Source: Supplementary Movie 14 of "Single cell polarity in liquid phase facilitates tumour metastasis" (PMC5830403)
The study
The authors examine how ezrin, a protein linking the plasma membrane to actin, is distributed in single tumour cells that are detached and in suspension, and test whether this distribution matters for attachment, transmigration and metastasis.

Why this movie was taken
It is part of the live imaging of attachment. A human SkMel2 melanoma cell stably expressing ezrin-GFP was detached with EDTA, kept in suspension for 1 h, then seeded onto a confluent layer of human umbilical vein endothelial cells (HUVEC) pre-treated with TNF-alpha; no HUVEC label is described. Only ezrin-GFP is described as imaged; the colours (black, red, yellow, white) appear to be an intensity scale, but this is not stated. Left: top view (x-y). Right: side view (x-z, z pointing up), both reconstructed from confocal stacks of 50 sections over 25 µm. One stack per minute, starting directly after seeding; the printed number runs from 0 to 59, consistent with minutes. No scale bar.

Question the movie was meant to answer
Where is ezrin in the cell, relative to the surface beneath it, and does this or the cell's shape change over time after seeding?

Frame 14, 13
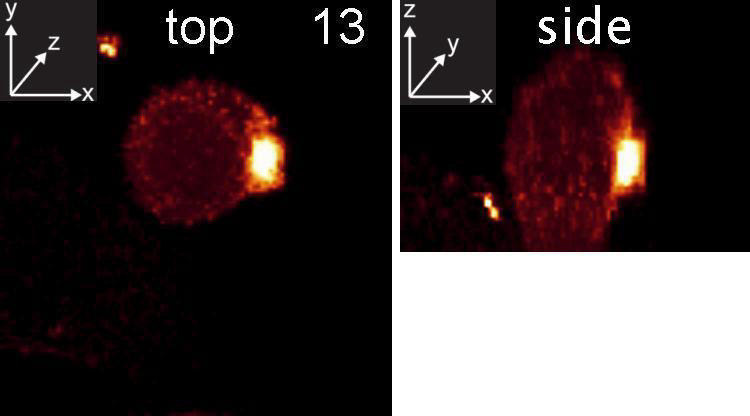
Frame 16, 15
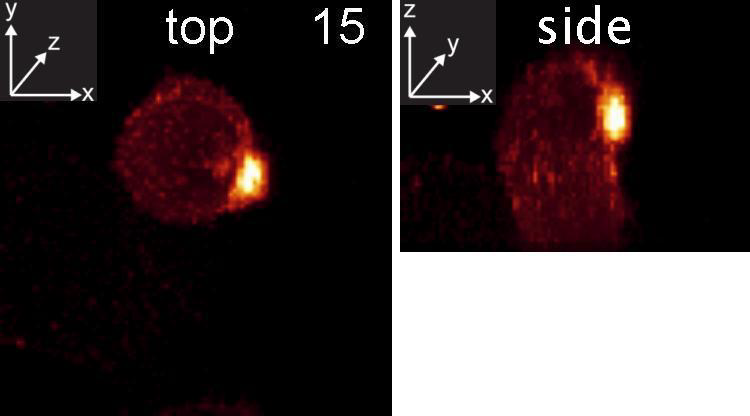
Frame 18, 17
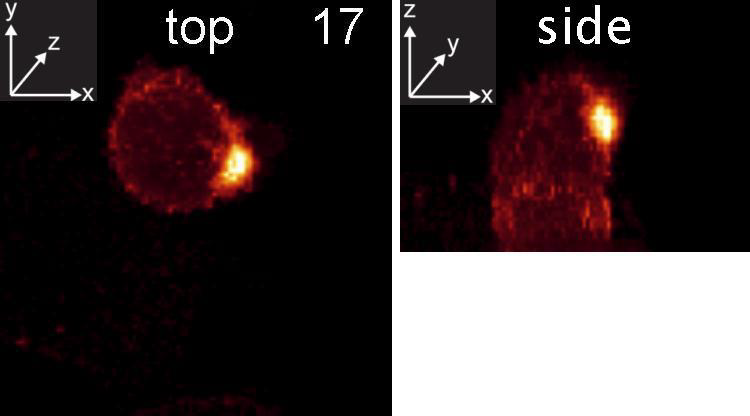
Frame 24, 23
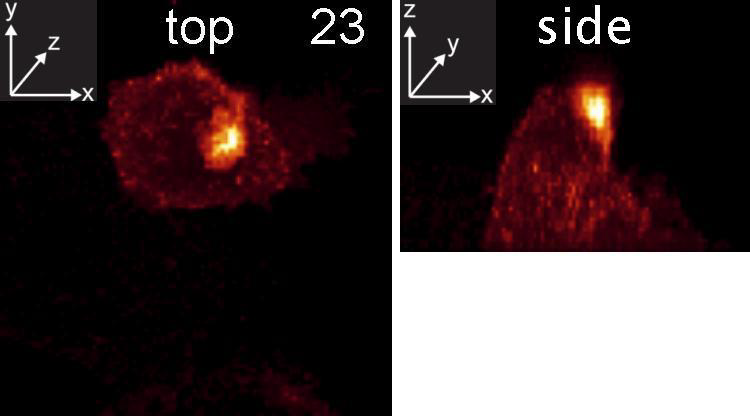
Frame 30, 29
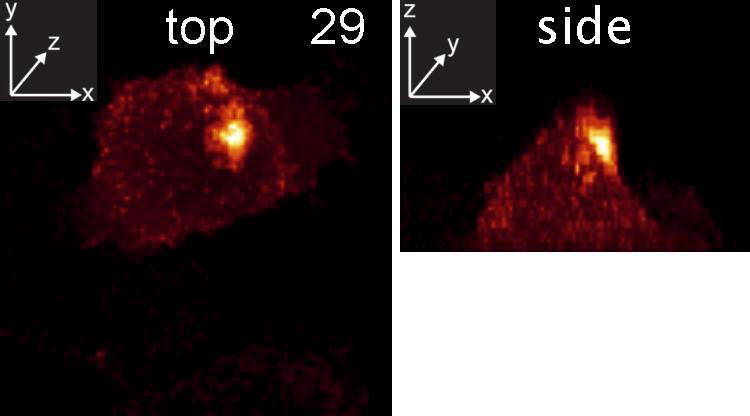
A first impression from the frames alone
The first spreading sheet is ezrin-poor yet starts on the side the cap has just vacated. Frames: a faint lobe beside the cap at about clock 16-17 lengthens into a ragged sheet by clock 20-23, on the same flank where the cap sat low until clock 11. It carries little ezrin-GFP. Known: active ezrin raises membrane-cortex attachment, and lower attachment can favour protrusion. Inference: removal of ezrin from this patch of cortex might leave a weakly tethered, protrusion-prone site, or the cap may bring membrane or adhesion receptors that seed it. Chance first contact there is the null explanation.

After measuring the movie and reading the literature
Spreading sheet below the risen ezrin cap
In one melanoma cell a thin, dim sheet spreads from the flank where the ezrin cap had been low, but its dimness can be largely explained by thinness, and in none of three other capped cells did the first sheet start where the cap had just left.

What cannot be tested comes first: one ezrin channel, no membrane marker and four polarised cells cannot show a cause. The finding is a place and a time in one cell.

That part holds. The bright cap sits low on the right flank until clock 11, then climbs from 57 to 133 px by clock 15, staying on that side in top view. A faint rim beneath it then grows from 217 px at clock 16 to 6029 at clock 25, within about 10 degrees of the cap's earlier low position. A bright bulge at top left enlarges at clock 14-16, so this is the first thin sheet rather than clearly the first shape change.

"Ezrin-poor" is less secure. The sheet is a basal layer, its signal falling 39, 23, 10, 7 in successive bins at clock 18, so a projection through the tall body exaggerates the contrast. A second sheet about 150 degrees away is as dim, and so are protrusions far from the cap in Movie 16, at 0.40-0.63 of the body. Two measurements go the other way. In the lowest plane the sheet is still only 0.38-0.82, median 0.62, of the layer under the body; the body's greater width biases this, but a real deficit is not excluded. And Movie 13's first protrusion is not dim, 0.95-1.07. The taller side-view ramp is probably mostly a faint neighbour.

The link to a just-vacated flank repeats in 0 of 3 other polarised cells. In Movie 13 the first protrusion lies 150-156 degrees from a low cap; in Movie 16 the first ones lie 67-178 degrees away. In Movie 12 a cap-side patch is visible by 14-15 min and sustained from about 17 min, while the cap stays low to at least 23 min. That fits a cap-side contact but not vacating. Counting loosely, a cap-side start is 2 of 4, which is no test. Whether the cap slides or the cell rolls is also unknown.

The source paper plots this cell's cap movement (Fig. 5e) and faster spreading of polarised cells (Fig. 9c,d), but no sheet direction in what I opened. It shows adhesion receptors in the pole, so contact seeding stays possible. In zebrafish, weaker ERM attachment favoured blebs over lamellipodia, which does not help the tether-loss idea. I judge ordinary spreading most likely, about 70%.

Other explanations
1. Ezrin removal leaves weakly tethered, protrusion-prone cortex: about 9%. For: place and delay in 1 cell; matched-plane ratio 0.62. Against: 0 of 3 other polarised cells; equally dim lower-left sheet. Not shown that the cap slid over fixed cortex; if the cell rolled, that base is not the patch the cap left.
2. Low cap seeds adhesion (receptors, spare membrane): about 15%. For: Movie 14, the cap-side patch in Movie 12, and the paper's CD44, beta1-integrin, MCAM, membrane accumulation and pole-substrate contact at 5 min. Against: Movies 13 and 16 start away from the cap. Receptors not imaged during spreading.
3. The lobe is a separate low-expressing cell: about 5%. For: dim neighbours, sharp intensity step. Against: absent at clock 13-15, grows continuously from the cell edge, later merges into the spindle tip.
4. Bleb or artefact: about 1%. Ragged, spiky, lasting.

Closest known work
PMC5830403 (opened), nearest: same cell, cap reorientation and faster early spreading of polarised cells; no sheet-to-cap angle. Left as new: only the position of one sheet in one cell.
PMC2994655 (passages opened): zebrafish ERM deficiency lowers membrane-cortex attachment, raises blebs and reduces lamellipodia and filopodia. Same idea that attachment shapes protrusion; whole-cell, and opposite for lamellipodia.
PMC3426669 (passages opened): apical actin/activated-moesin domain in spreading endothelial cells. Same: apical ERM domain during spreading. Differs: mainly fixed cells; nothing seen on a sheet at a cap's former site.
PMC3914813 (abstract only): lamellipodia appear in all directions; fits the null.
PMC12699424 (abstract only): linker-poor regions direct blebs.
That membrane-actin linker release precedes protrusion is a lead recalled from memory; a search did not find the paper.

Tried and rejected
A check segmentation used too high a threshold and fragmented the body; replaced. A check's fixed side-view window overran the tip or body edge; redone in a check, which lowered the matched-plane ratio from about 0.75 to 0.62 and weakened the pure-thinness reading. A check's Movie 12 base values included the body's overhang; redone in a check. A tall-wedge sheet: the upper ramp instead tracks a neighbour. A separate cell: disfavoured by continuity. A check stopped at clock 29; a check's Movie 16 output was cut off and was rerun. Later Movie 16 protrusions at -30 to +30 deg (clock 9-13), after the cap swung left, loosely fit the idea but are not first. Rolling against sliding was not tested.

